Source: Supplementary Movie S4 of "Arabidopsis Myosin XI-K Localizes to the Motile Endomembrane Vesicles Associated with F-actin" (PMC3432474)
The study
The authors tag Arabidopsis thaliana myosin XI-K, an actin-based motor, with yellow fluorescent protein (YFP) and examine where it is found in living leaf and root cells and what it may carry.

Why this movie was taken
Root hairs are single-cell outgrowths that elongate in a polarized way. This movie films a growing root hair; a companion movie (S5) films a mature one. The plants, called 3KOR, are xi-k xi-1 xi-2 triple myosin knockouts transformed with a genomic copy of XI-K carrying YFP at the end of its coding sequence. Green is the XI-K:YFP signal; there is no second marker. Live confocal imaging (Zeiss LSM 510, 63x 1.4 NA objective). Single panel: one hair lying horizontally, with its rounded end at the right. 25 frames. Frame interval, total duration and scale are not stated, and no clock or scale bar is printed; whether each frame is a single optical plane or a projection is also not stated.

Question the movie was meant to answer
How is myosin XI-K distributed within a growing root hair, and does the labelled material move or change over time?

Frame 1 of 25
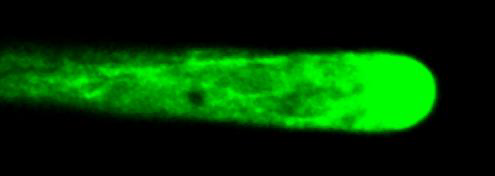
A growing root hair is one tubular cell that lengthens only at its dome, where secretory vesicles deliver membrane and wall material. In root hairs generally, thick actin bundles run along the shank and give way near the apex to fine, dynamic actin, with vesicles crowded in the dome. Class XI myosins walk along actin and drive streaming and organelle traffic; losing XI-K stunts root hairs. Here XI-K:YFP is expressed in a plant lacking native XI-K, XI-1 and XI-2, so the signal reports the tagged motor itself, and the movie asks where it sits and whether it moves.

At this moment the hair is strongly polarized: XI-K fills the whole apical dome, while the shank holds less, arranged in lengthwise streaks and a patchy mesh. The streaks probably follow actin bundles or cytoplasmic strands. The dim areas are probably vacuole or organelles that exclude the motor: one small round gap in the shank and two faint pockets just behind the dome, one near the midline and one near the lower flank. The dome matches the expected vesicle zone, so the motor may be bound to vesicles there, but neither actin nor vesicles are labelled. In another study, tagged XI-K peaked about 3 µm behind RabA4b secretory vesicles and did not simply follow a soluble cytosolic marker (PMC3792037), so neither RabA4b vesicles nor dense cytoplasm alone is an obvious explanation. The saturated signal hides any such structure within this dome. Growth cannot be judged from one frame.

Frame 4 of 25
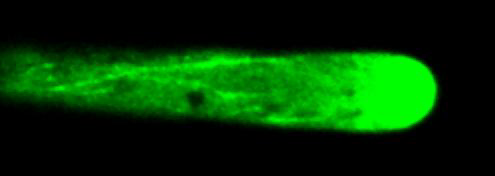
The hair keeps its motor pool at the apex while the cytoplasm behind it streams and reorganizes. XI-K still fills the dome, and its border with the shank shifts little except for drawing in along the upper flank, so this is a maintained zone rather than a passing cluster. Individual motors could still be exchanging rapidly inside it, which saturation would hide.

In the shank, the broken streaks of the first frame give way by the next two frames to a long, nearly continuous oblique strand, while patches just behind the dome become dimmer and more even, partly because the whole shank loses about a tenth of its signal, probably to bleaching. XI-K is probably redistributing along actin bundles, or the strands themselves are bending and moving into focus. Motor-poor pockets in the middle and lower cytoplasm drift away from the tip; the one on the midline just behind the cap retreats by about a tenth of the hair's width. Mottled label around them shifts the same way, so rearward streaming is more likely than a change in one vacuole's shape. By contrast, the round gap farther back stays put, so it is not being swept along. The apex does not advance beyond frame-to-frame jitter over this interval.

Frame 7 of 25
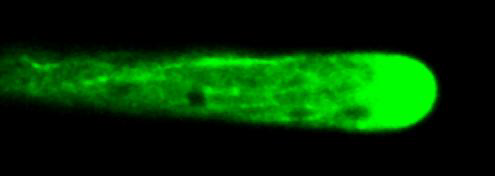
The hair's cytoplasm circulates behind a stable motor-rich apex. Mottled XI-K along the midline and lower half keeps shifting away from the tip, and the midline pocket just behind the cap retreats a little further as it blurs. Farther back, along the upper flank, labelled material shifts the opposite way: a bright patch at the rear end of the long oblique strand steps tipward along its line. Opposed lanes like these fit the circulating streaming known from root hairs (PMC3953408), probably on actin bundles of opposite polarity, though the motor could be driving the flow or being carried by it.

At the base of the dome, a motor-poor pocket near the lower flank grows from a faint notch into a distinct oval and stays in place, pressing slightly into the edge of the XI-K zone. A second pocket sharpens just behind it as the XI-K streak along that flank fades. Vacuole lobes or large organelles are probably displacing labelled cytoplasm there, or coming into focus.

In the shank, the oblique strand breaks up toward its rear while its part along the upper flank stays bright and becomes more compact. A short, bent strand also appears farther back. The round gap holds its position within this flow, and the apex has not yet advanced beyond frame-to-frame jitter.

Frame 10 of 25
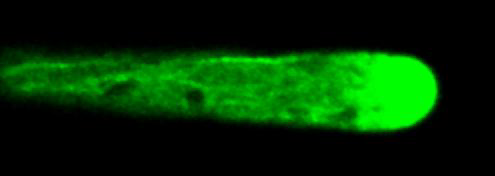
The hair keeps its XI-K cap at the apex, but the rear edge of that cap proves flexible. The motor-poor pocket against its lower flank retreats slightly from the tip over successive frames, with motor-rich cytoplasm lying in front of it, and the middle of the cap bulges rearward. Apical cytoplasm and the pocket, probably a vacuole lobe or organelle, seem to be trading space. Label along the midline continues to drift away from the tip, so the bulge may be apical cytoplasm drawn into that rearward stream. The dome edge now lies about 2% of the hair's width ahead of its first position, while the round gap has not moved; this is small, but compatible with slow elongation.

In the shank, XI-K strands remodel within single frame intervals. The short, bent strand far back straightens, then becomes part of a long, thin line, while the upper-flank strand thins. Another strand comes to arch over the round gap, and a second, elongated gap sharpens farther back. Actin bundles may be straightening or joining, with motor redistributing along them, but strands shifting through focus could look the same.

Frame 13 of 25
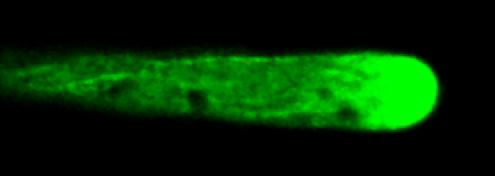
The hair keeps XI-K concentrated at its apex, while the cytoplasm just behind the cap becomes more sharply partitioned. A motor-poor pocket near the midline becomes distinct and rounder, and drifts away from the tip by roughly an eighth of the hair's width. It lies on the path of the midline pocket seen behind the cap in the first frames, so it is probably that same vacuole lobe or organelle coming back into clear view as streaming carries it rearward. The lower-flank pocket stays nearly in place, rounding and darkening by the end, so it is held while material beside it moves.

In the shank, XI-K shifts among short-lived tracks. Scattered patches along the lower flank line up and end as a long, thin strand, while the compact upper-flank strand becomes longer, fainter and beaded. The strand arching over the round gap lengthens, then vanishes within one interval. Label along the upper flank shifts tipward as the midline and lower label shifts rearward, so the material does move directionally, though no single patch can be followed far. Motor is probably travelling or being carried along actin bundles that are themselves moving, with focus changes contributing. The apex edges forward again, now about 3% of the hair's width beyond its first position relative to the fixed round gap.

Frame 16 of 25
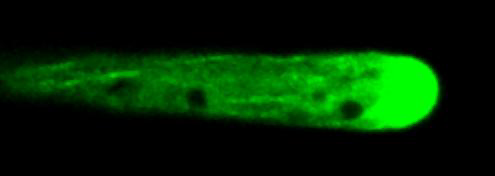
The hair keeps its XI-K cap at the apex, but the cap's rear margin pulls in. Motor-rich cytoplasm that reached back along the upper flank dims over successive frames, leaving a steeper border with mottled cytoplasm behind it. This local loss is greater than the gradual bleaching of the shank, so the bright zone really shortens from behind there, perhaps as motor-bearing vesicles and dense cytoplasm thin out. The dome edge holds its small forward gain.

The lower-flank pocket darkens and rounds into a sharply bounded disc, shifting slightly inward, while the midline pocket continues its slow rearward drift with the surrounding label. Their different motions argue against drift of the whole hair. A spherical organelle or vacuole lobe moving into focus would explain the disc better than a swelling compartment.

Farther back, the oblique strand breaks into patches, re-forms as a beaded line, then concentrates XI-K in its forward part, whose leading end creeps tipward. Label along the upper flank as a whole also shifts tipward, so circulation persists, with this strand probably lying in the tipward lane. The lower-flank strand fades as another sharpens nearer the midline. Motor is probably shifting along moving actin bundles, but refocusing strands could look similar.

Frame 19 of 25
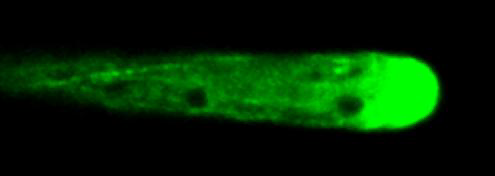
The hair keeps its XI-K cap while the cytoplasm behind it goes on exchanging motor-rich and motor-poor regions. The cap's border slants, drawing in slightly along the upper flank but reaching a little rearward along the lower one, so the earlier shortening is not uniform. The midline pocket fades within one interval, and by the end brighter, smoother cytoplasm occupies its place. A small pocket on the upper side of the midline leaves the cap margin and drifts stepwise away from the tip by almost a quarter of the hair's width, faster than the midline pocket did, probably an organelle or vacuole lobe carried in the rearward stream. The lower-flank disc stays put, becoming oval and softer-edged. A defocusing organelle or a deforming vacuole lobe could explain that.

In the shank, the oblique strand's bright forward segment gives way to a longer, beaded line whose leading end extends tipward over the last two intervals. Label farther forward on the upper flank also shifts tipward, which favors motor or cargo moving along actin there, though a strand tilting into focus could add to it. A midline streak forms and disappears. The round gap stays fixed. Measured from it, the apex is now almost 4% of the hair's width ahead of its first position, small but consistent with slow elongation.

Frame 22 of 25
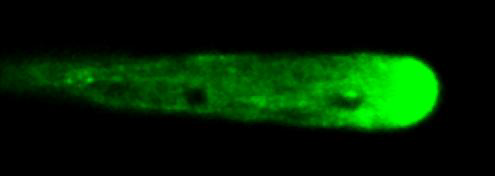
The hair keeps its XI-K cap at the apex, but the cap's rear margin loosens. It holds along the lower flank for two intervals, then thins there in the last, leaving a graded shoulder of XI-K behind a shorter saturated zone. The tip does not advance further, so motor-bearing vesicles or dense cytoplasm are probably dispersing at the rear margin, though continued bleaching or a small focus shift could contribute.

The lower-flank disc loses its round outline and becomes a long, ragged pocket. A bright XI-K patch then appears on its inner edge within one interval, leaving the pocket crescent-shaped. That change favors a deformable vacuole lobe indented by cytoplasm over a rigid organelle, but the patch could instead lie on an organelle crossing in front of it.

In the shank, the oblique strand reaches farther along the upper flank, then breaks up, leaving a cluster of XI-K puncta farther back. No net tipward shift can now be detected along that flank, so the tipward lane is intermittent or has left focus, whereas label along the midline and lower half still moves away from the tip. The round gap stays fixed.

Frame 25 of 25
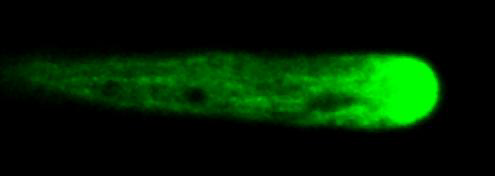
The hair redistributes the rear of its XI-K cap rather than rebuilding it. Along the upper flank the saturated zone reaches farther back within one interval and then holds, while along the lower flank it thins, so the cap's slant reverses and its saturated area stays about the same. Motor-bearing vesicles or dense cytoplasm are probably shifting from one side of the margin to the other, though a focus shift could contribute. The tip stays put.

The bright patch indenting the lower-flank pocket dims within one interval, and the pocket stretches rearward into a long, axis-aligned spindle bordered by motor-rich cytoplasm. Label around it continues to drift away from the tip, so the rearward stream is probably drawing out a deformable vacuole lobe.

Farther back, the XI-K puncta disperse within one interval. A beaded lower-flank strand smooths, then fades, as a beaded line sharpens nearer the midline, probably motor on shifting actin bundles. The round gap stays fixed.

Overall, XI-K maintains a stable apical pool with a fluctuating rear edge, ahead of a circulating shank in which midline and lower cytoplasm moves rearward throughout and upper-flank material moves tipward for part of the time. The apex ends almost 4% of the hair's width ahead of its first position. Without a time scale this gives no growth rate, and the motor's cargo remains unidentified.

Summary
The hair maintains a polarized pool of XI-K at its apex, ahead of a shank whose cytoplasm circulates and is constantly remodelled. In root hairs generally, class XI myosins move cargo along actin, and secretory vesicles feed the growing dome. Here XI-K fills the dome in every frame. The cap's rear margin fluctuates: it pulls in along the upper flank around frames 13–16, loosens by frame 22, and by frame 25 reaches back along the upper flank while thinning along the lower. The saturated zone ends at about half its first area, but the shank also loses about 40% of its signal, so bleaching probably explains much of that overall shrinkage.

Behind the cap, label and motor-poor pockets along the midline and lower half drift rearward throughout. One midline pocket, dim around frames 7–10 but on one continuous path, retreats by about half the hair's width between frames 1 and 16. Upper-flank label moves tipward during much of frames 4–19. A pocket beside the cap becomes disc-like by frame 16 and a long spindle by frame 25, probably a deforming vacuole lobe. One round gap stays put. Measured against it, the tip advances by almost 4% of the hair's width, mostly before frame 19. The companion movie of a mature hair shows no such advance. Real times are unknown.

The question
The movie answers this largely. Distribution is clear: XI-K is strongly enriched in the apical dome, with less in shank strands, puncta and diffuse cytoplasm (frames 1, 7, 13, 19, 25). In the mature companion hair, by contrast, XI-K forms only a thin layer around a vacuole-like space reaching the dome. Change over time is also clear: strands remodel, and the cap's rear edge shifts while its apical position persists (compare 1, 13 and 25).

Labelled material does move directionally, rearward along the midline and lower half and intermittently tipward along the upper flank, like the circulating streaming known from root hairs (PMC3953408). Whether XI-K walks, drives this flow or is carried by it cannot be told. Saturation hides motion within the dome. Without actin, vesicle or volume markers, the movie cannot show what XI-K binds or how much enrichment reflects dense cytoplasm. In another study, tagged XI-K peaked behind RabA4b vesicles and differed from a soluble marker (PMC3792037). Absolute speeds cannot be calculated.

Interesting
First, opposed lanes of labelled material run past each other behind a cap that stays in place (frames 4–19). Oppositely oriented actin bundles probably set the lanes. Confidence is high for the rearward lane, moderate for the tipward one and low on the cause. Timed imaging with actin and organelle markers, with and without the tagged motor, would test it, and photobleaching the cap would measure exchange.

Second, the round gap persists in the shank through all frames while cytoplasm streams past. An anchored organelle or a stable vacuole lobe could exclude XI-K there. Confidence is high in its persistence and low in its identity. Tonoplast, plastid and nuclear markers would identify it, and actin disruption would test anchoring.

Third, the pocket beside the cap changes from disc to spindle (frames 16–25), lengthening in the direction of the rearward stream. Flow or strands may be reshaping a vacuole lobe. Confidence is moderate, since another structure could enter focus. Tonoplast and actin co-imaging in three dimensions would test this.

